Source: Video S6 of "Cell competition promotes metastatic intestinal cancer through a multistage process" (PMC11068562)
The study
The authors combine mouse wild-type liver cells with mouse small intestinal cancer cells (Apc fl/fl, Kras G12D/WT, Trp53 fl/R172H) in 3D culture, as a model of how the two populations interact in liver metastasis.

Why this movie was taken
To compare mixed organoids made with wild-type liver cells in two states. Left panel, "Progenitor": cholangiocyte-derived liver progenitor cells. Right panel, "Differentiated": hepatocyte-like cells obtained from such progenitors by a 15-day differentiation protocol. In both, small clumps of liver cells were aggregated with clumps of cancer cells and plated in basement membrane extract. Magenta is membrane-bound tdTomato, marking wild-type liver cells; green is Dendra2, marking cancer cells. Live spinning-disc confocal imaging, 20x objective, shown as maximum projections of a stack about 300 µm deep (5 µm steps). One frame every 5 h, clock printed from 0 to 70 h. No scale bar is visible in the frames checked.

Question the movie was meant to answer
How do the wild-type and cancer populations in mixed organoids change over time, and does this depend on the differentiation state of the liver cells?

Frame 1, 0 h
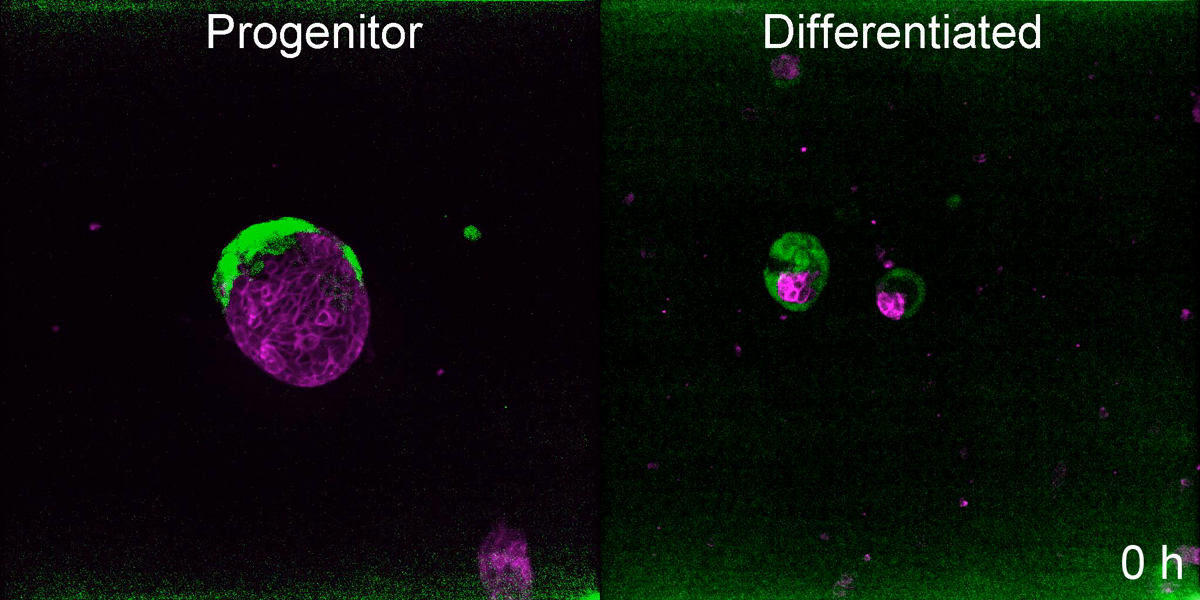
Two epithelia share one wall in these organoids: wild-type mouse liver cells, outlined by membrane tdTomato, and intestinal cancer cells filled with Dendra2. Cholangiocyte-derived progenitors are known to grow in matrix as hollow, polarised, proliferative cysts, whereas hepatocyte-like differentiation usually slows division. The cancer cells lack Apc and carry activated Kras and mutant p53, so Wnt and growth-factor signalling run with little external input and stress checkpoints are weakened. The experiment asks whether neighbouring liver cells hold their place, expand or are lost beside such cells, and whether their differentiation state matters.

At 0 h the populations are already joined but remain in separate territories. In the progenitor organoid, liver cells form most of a large, rounded cyst, their membranes making a continuous cobblestone mesh, while cancer cells occupy a cap at one pole and a smaller patch nearby. The two main differentiated organoids are much smaller; their liver cells sit in a compact cluster at one side, and cancer cells make up much of the rest, around dark spaces that are probably lumens. Scattered tdTomato specks are probably single cells or fragments that did not aggregate. Starting size and liver share therefore differ, so each organoid is best judged against its own start.

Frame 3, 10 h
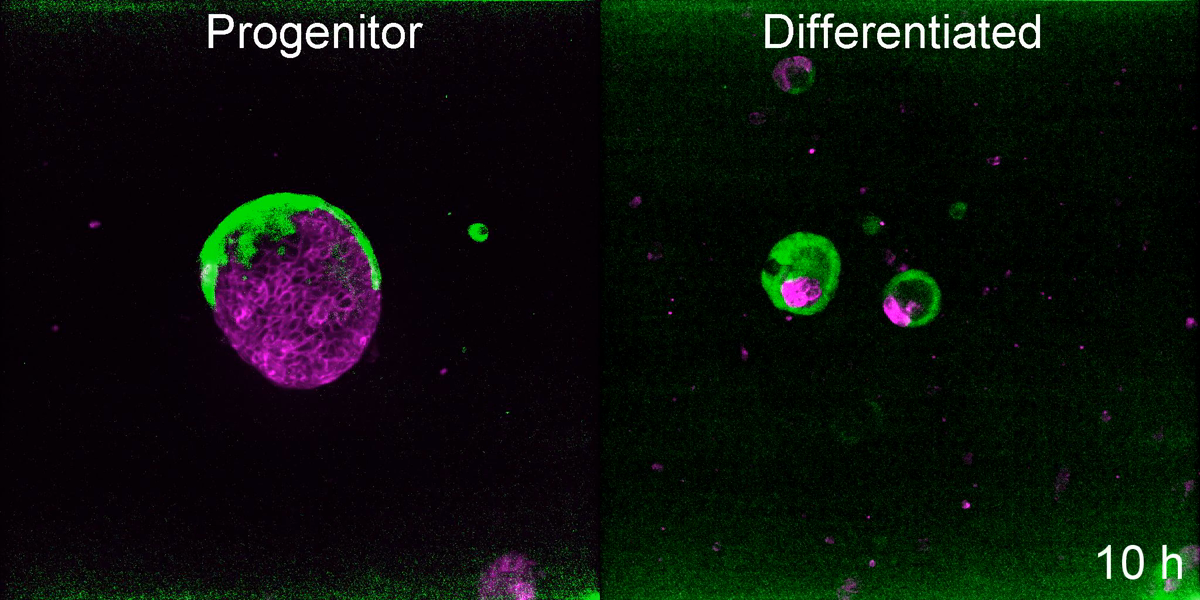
Both populations are expanding, and the cancer cells grow proportionally faster. In the progenitor organoid, the cancer cap thickens and extends along the rim until it meets the smaller patch, forming one nearly continuous arc by 10 h. Lobes of cancer cells also reach over the liver territory, though in a projection they may lie on a different wall. Projected cancer area rises by more than half, liver area by about a third, so the liver share slips only slightly. The progenitors keep an unbroken membrane mesh with more and slightly smaller outlines, which fits division, though overlap of the two walls could contribute. Fluid pumped into a lumen probably adds to the swelling.

In the differentiated organoids, the cancer cells build fuller shells around the dark spaces, supporting the lumen reading. The liver clusters barely change in area. Their tdTomato brightens until part of it saturates, which hides some cell outlines, so neither compaction nor loss can be read from it. A cancer-only cluster nearby also grows, so this growth does not require direct liver contact.

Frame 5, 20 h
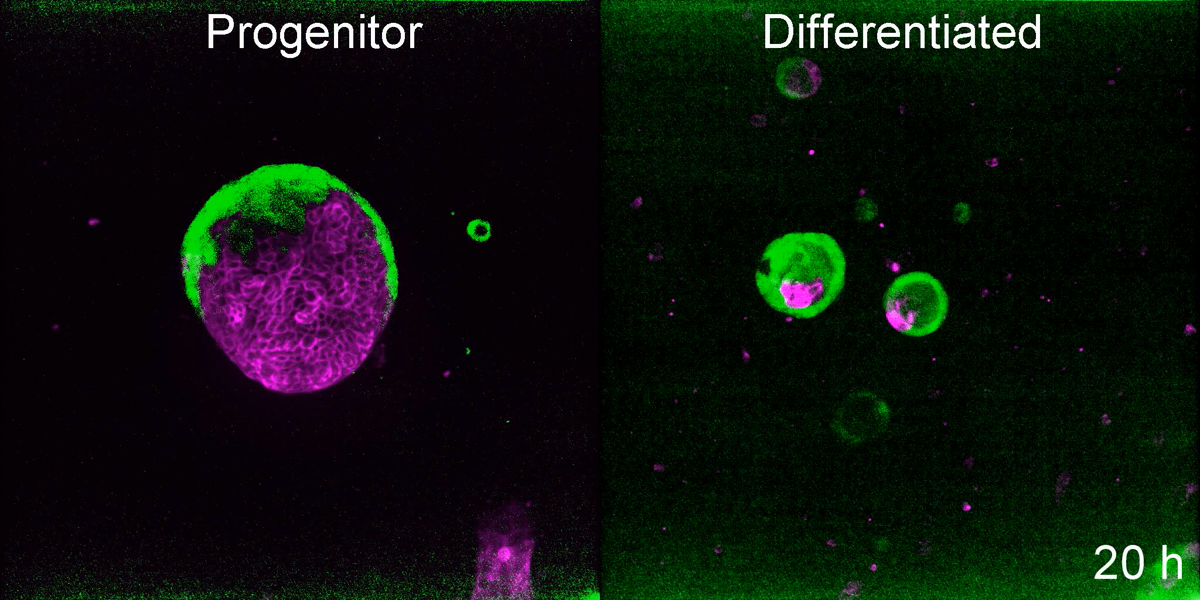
Both populations in the progenitor organoid are now expanding, so the cancer cells gain ground without visibly eliminating their neighbours. The cyst swells steadily, and the cancer arc lengthens along both flanks and thickens on the side of the former small patch, while its separate lobes merge into a broader sheet. The progenitors still form an unbroken membrane mesh over an area about 30% larger. The outlines become more numerous and stay as small or slightly smaller, so division probably supplies most of this growth rather than stretching. Where two cancer lobes flank the liver border, a few liver cells are left as a narrow projection between them.

In the differentiated organoids, cancer cells drive the modest growth. The liver cluster in the larger one stays about the same size with a ragged edge; in the smaller one it looks patchier, which could be early cell loss, dispersal or rotation. Liver share is therefore falling, mostly by dilution so far.

A cancer-only clump beside the progenitor organoid opens into a ring around a central lumen, showing these cells can still build a hollow epithelium without liver contact.

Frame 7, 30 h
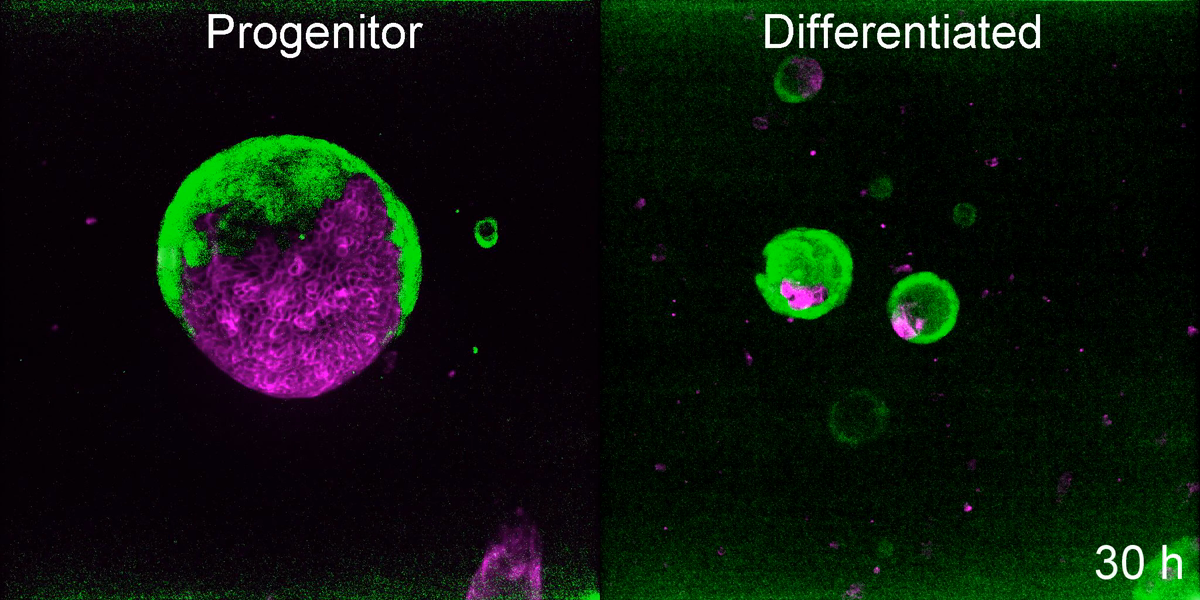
The cancer cells now supply most of the progenitor cyst's growth, nearly doubling their projected area, while the liver progenitors still expand but more slowly, by about a fifth. The cyst widens by about a fifth by 30 h, and its tapered liver pole rounds out, as expected if luminal fluid pressure stretches a shared wall. The cancer cap thickens, its sheet broadens, and both arms creep farther toward the liver pole. The progenitor sheet stays continuous, but its share falls to about 60%. Between two cancer lobes, the narrow liver projection has become a small outpost tied to the main sheet by a thin strand, as if the growing lobes were pinching it off.

More bright, rounded outlines now stand out within the progenitor mesh, and the mesh is at its finest so far. These could be dividing, crowded or extruding cells, or overlapping walls.

In the differentiated organoids, cancer cells again enlarge the shells modestly. The larger organoid's liver cluster persists without expanding, and the smaller one's stays patchy, so dilution is still better supported than wholesale liver-cell loss.

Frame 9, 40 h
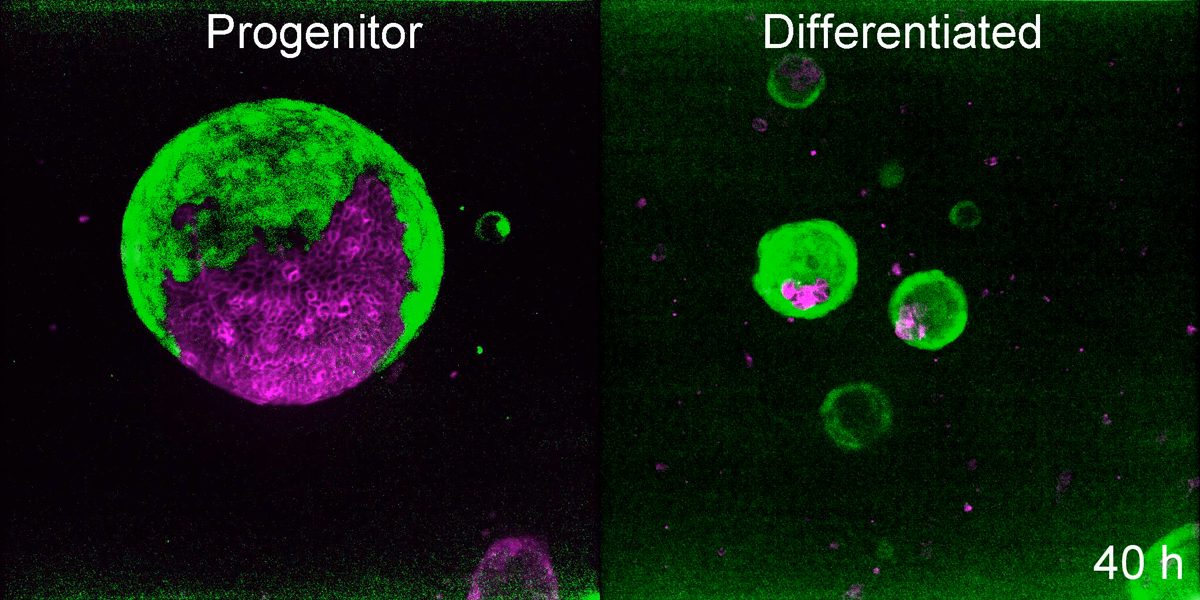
The cancer cells drive most of the progenitor cyst's swelling: it widens by roughly another fifth, mainly toward the cancer pole, while the liver pole barely moves. Their sheet fills in and sends irregular lobes into the border, and its arms creep slightly farther toward the liver pole. Division, spreading and luminal pressure could all contribute. The progenitors still cover a similar projected area as an unbroken mesh, so their expansion is stalling and their share drops below half without obvious mass loss. Near the border, their outlines look more open and polygonal, suggesting stretching. The outpost's strand lengthens as cancer lobes widen around it, and a separate tdTomato patch inside the cancer cap fades. Some bright, rounded outlines persist for the full 10 h, too long for a single mitosis; retained extruding cells or local overlaps fit better.

In both main differentiated organoids, the cancer shell grows modestly. The larger one's liver cluster keeps its area and tdTomato signal. The smaller one's compact patch loosens into dimmer pieces over a slightly larger area with nearly the same total signal, which favours spreading or rearrangement over death; their share still falls mainly by dilution. A third organoid, mostly liver cells at the start, is now ringed by cancer cells. A cancer-only cyst nearby also enlarges.

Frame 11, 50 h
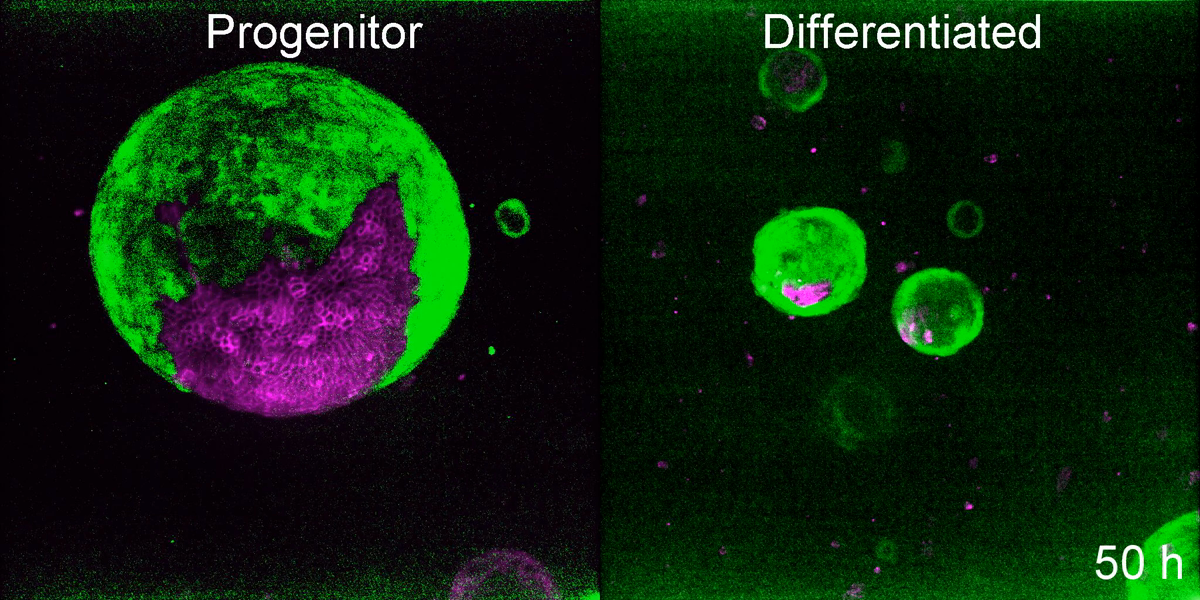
The cancer cells supply nearly all of the progenitor cyst's continued growth. The cyst widens by nearly another fifth, but the liver sheet gains almost no area, and parts of its border with the cancer cells sit slightly nearer the liver pole. Uniform luminal pressure should enlarge both territories, so the progenitors probably divide little now, resist stretch, or lose cells about as fast as they add them. Their mesh stays unbroken, with about the same number and spacing of outlines as at 40 h and open polygons still near the border, which favours stalled growth over further crowding. The cancer sheet dims next to the border, perhaps thinning as it spreads. The small liver outpost moves farther from the main sheet on its lengthening, narrow strand, as if growing cancer lobes were separating them.

In the differentiated organoids, cancer shells enlarge while liver cells begin to lose ground. The larger organoid's cluster flattens into a compact, smooth-edged crescent against the wall and shrinks by about a tenth. The smaller one's patch dims and shrinks by about a sixth, and a bright piece stands apart from its fainter remainder, suggesting early death or dispersal.

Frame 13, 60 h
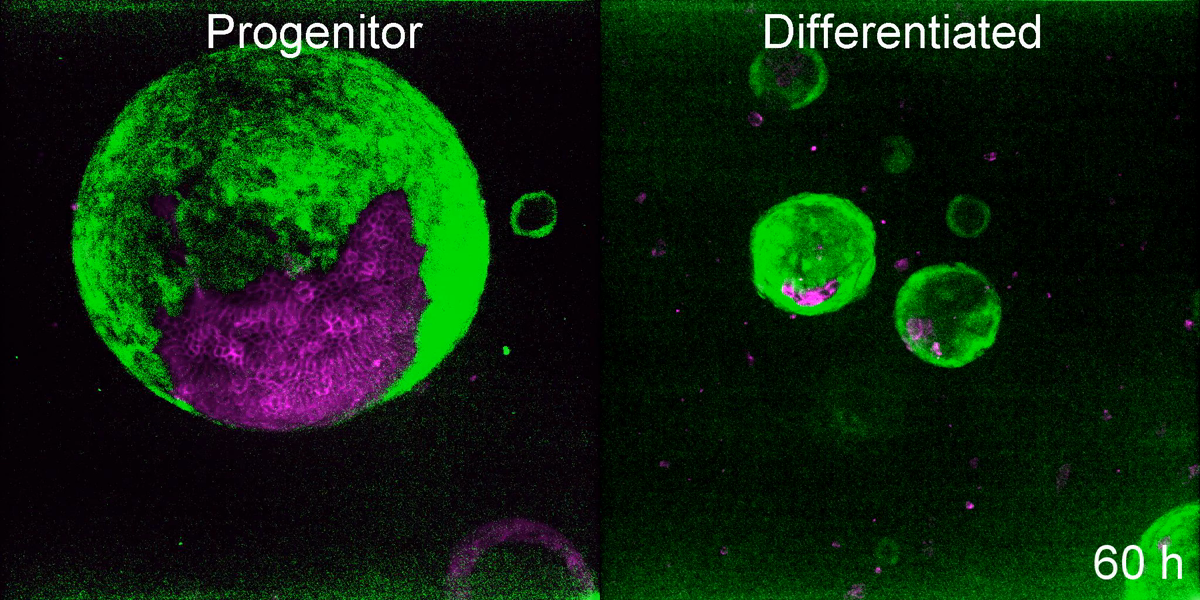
Both populations now gain area in the progenitor cyst, but the cancer cells still gain more. Growth slows to about a tenth in width by 60 h, and the cancer arc thickens alongside the liver sheet. The progenitor sheet gains slightly more than a twentieth in area and stays continuous, so it can still spread or grow, and net shrinkage is unlikely. Its bright clusters keep their relative positions, suggesting little cell mixing. The liver outpost fades and thins, consistent with cell loss, overgrowth or movement out of focus. Nearby, a tdTomato-only cyst enlarges at the field's edge, so liver progenitors probably can expand alone under these conditions.

In the differentiated organoids, cancer shells enlarge by roughly a tenth or more and become slightly lobed. The larger one's liver crescent turns ragged and splits into pieces, arguing against simple compaction, and two small tdTomato fragments now lie away from it, perhaps shed into the lumen or carried along the wall. The smaller one's patch persists but keeps losing ground: its area falls by about a fifth and its total tdTomato signal by about a third, while free tdTomato specks nearby stay as bright. Bleaching alone therefore does not explain the loss; cell death, dispersal or rotation out of focus could. Complete elimination is not seen.

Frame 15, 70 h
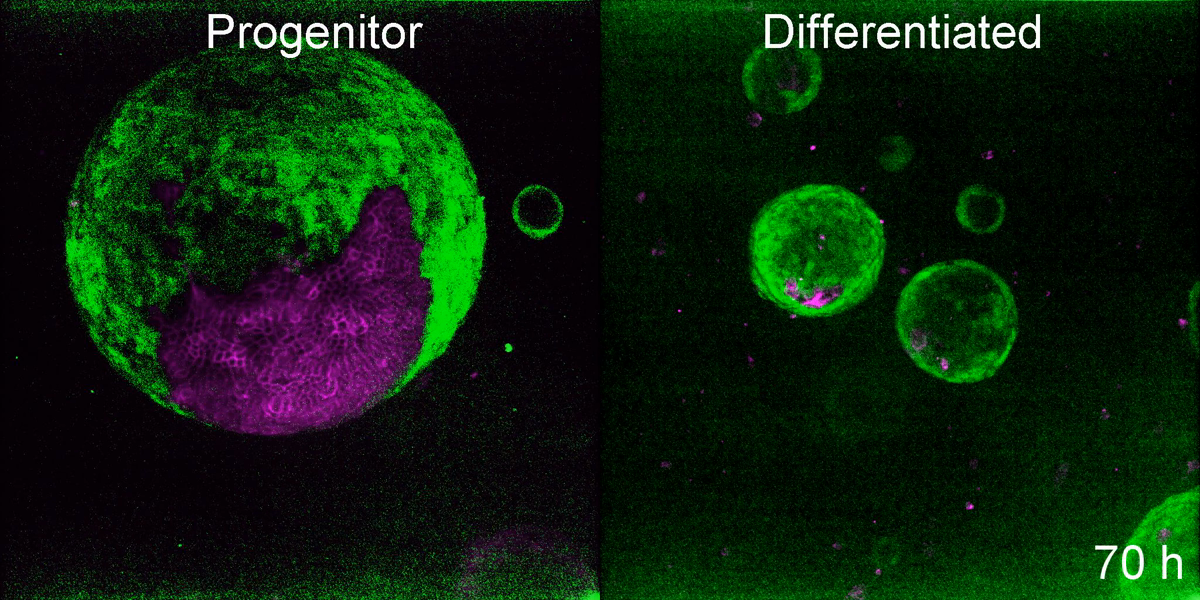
The progenitor cyst reaches a near-plateau: its width barely changes by 70 h and the liver sheet keeps its territory. The progenitors form an unbroken mesh with clearer, more open polygonal outlines, suggesting a flatter, perhaps stretched layer. Beside them, the bright cancer arc narrows and turns streaky, probably as that wall flattens or tilts. Dendra2 also dims in other organoids, so bleaching or focus may contribute, and I would not infer cancer-cell death. The small liver outpost fades further, leaving faint pieces.

In the differentiated organoids, the cancer cells still drive growth, widening the larger one by about a tenth and the smaller slightly more. Their shells round up and look thinner, as expected if luminal pressure smooths the wall. The larger one's liver cells remain as bright fragments, while the smaller one's fade to a few spots. Over 70 h, progenitors lost share mainly through dilution, whereas differentiated cells also lost cohesion and probably numbers; differing starting sizes limit the comparison.

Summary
Liver and cancer cells share one epithelial wall around what is probably a common, fluid-filled lumen, so each population's share depends on its division, spreading and survival. In the progenitor organoid, the cyst grows to about 2.7 times its starting width. Progenitors double their projected area by 30 h, while their outlines become more numerous and slightly smaller, which fits division; they then nearly stall and reach about 2.5 times by 70 h. Cancer cells grow from a polar cap into most of the wall, with the largest gains from 20 to 50 h and near-plateau after 60 h. The main progenitor sheet stays continuous, while a small outpost is pinched to a strand by 25–30 h and the strand breaks up by 65–70 h.

In the two main differentiated organoids, cancer shells roughly double in width or more. Liver clusters do not spread as a sheet; they keep most of their signal to about 40 h, then break up, leaving fragments or a few spots by 70 h. Death or dispersal is likely but unmarked. A third organoid, mostly liver at the start, ends as a cancer shell with faint liver signal.

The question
The movie answers it partly. Cancer cells gain share beside both kinds of liver cell. By rough projected area, progenitors fall from about three quarters to about a third of their organoid (0, 20, 40, 70 h), by dilution as the cancer cells grow faster and their own expansion stalls. Differentiated cells in the larger organoid fall from about a quarter to about a twentieth, and their clusters fragment (0, 40, 50, 70 h). The study's companion movies help: a pure progenitor organoid enlarges its projected area nearly eightfold in 70 h, and a pure differentiated one grows 1.7-fold without fragmenting. So both the progenitor stall and the differentiated breakup probably reflect the mixed setting. Cancer-only organoids quadruple in width in expansion medium but only double in differentiation medium; the media used here are not stated, so medium could confound the panels. One progenitor organoid, unequal starting sizes and shares, projection, and no cell counts or death marker prevent firm conclusions about rates, elimination or cause.

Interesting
1. The liver–cancer border becomes lobed but stays sharp, with little mixing from 0 to 70 h. Adhesion differences or border tension could keep the populations apart. The separation is fairly clear, the mechanism a guess. Test by staining cadherins and actomyosin, and by laser-cutting the border.

2. The liver outpost is pinched between cancer lobes (20–30 h), trails a lengthening strand, then fades (60–70 h); another small patch within the cancer cap fades by 40 h. Small, surrounded groups may be more vulnerable than large sheets, which could also help explain the differentiated clusters' fate independently of cell state. In mixed intestinal organoids, wild-type cells beside cancer cells are extruded and die by apoptosis [PMC8278394]; whether that happens here is unknown. Confidence is low, with two examples and possible focus loss. Test by varying patch size within each state, with a live caspase reporter and volumetric imaging.

3. A small cancer-only clump hollows by 20 h and reaches nearly three times its starting width by 70 h, similar to the mixed progenitor cyst. Cancer expansion may therefore need little liver contact. Independent growth is clear, but equal rates are uncertain. Test with size-matched pure and mixed organoids in the same medium, nuclear counts, EdU, and inhibition of CFTR-driven fluid secretion to separate division from swelling.

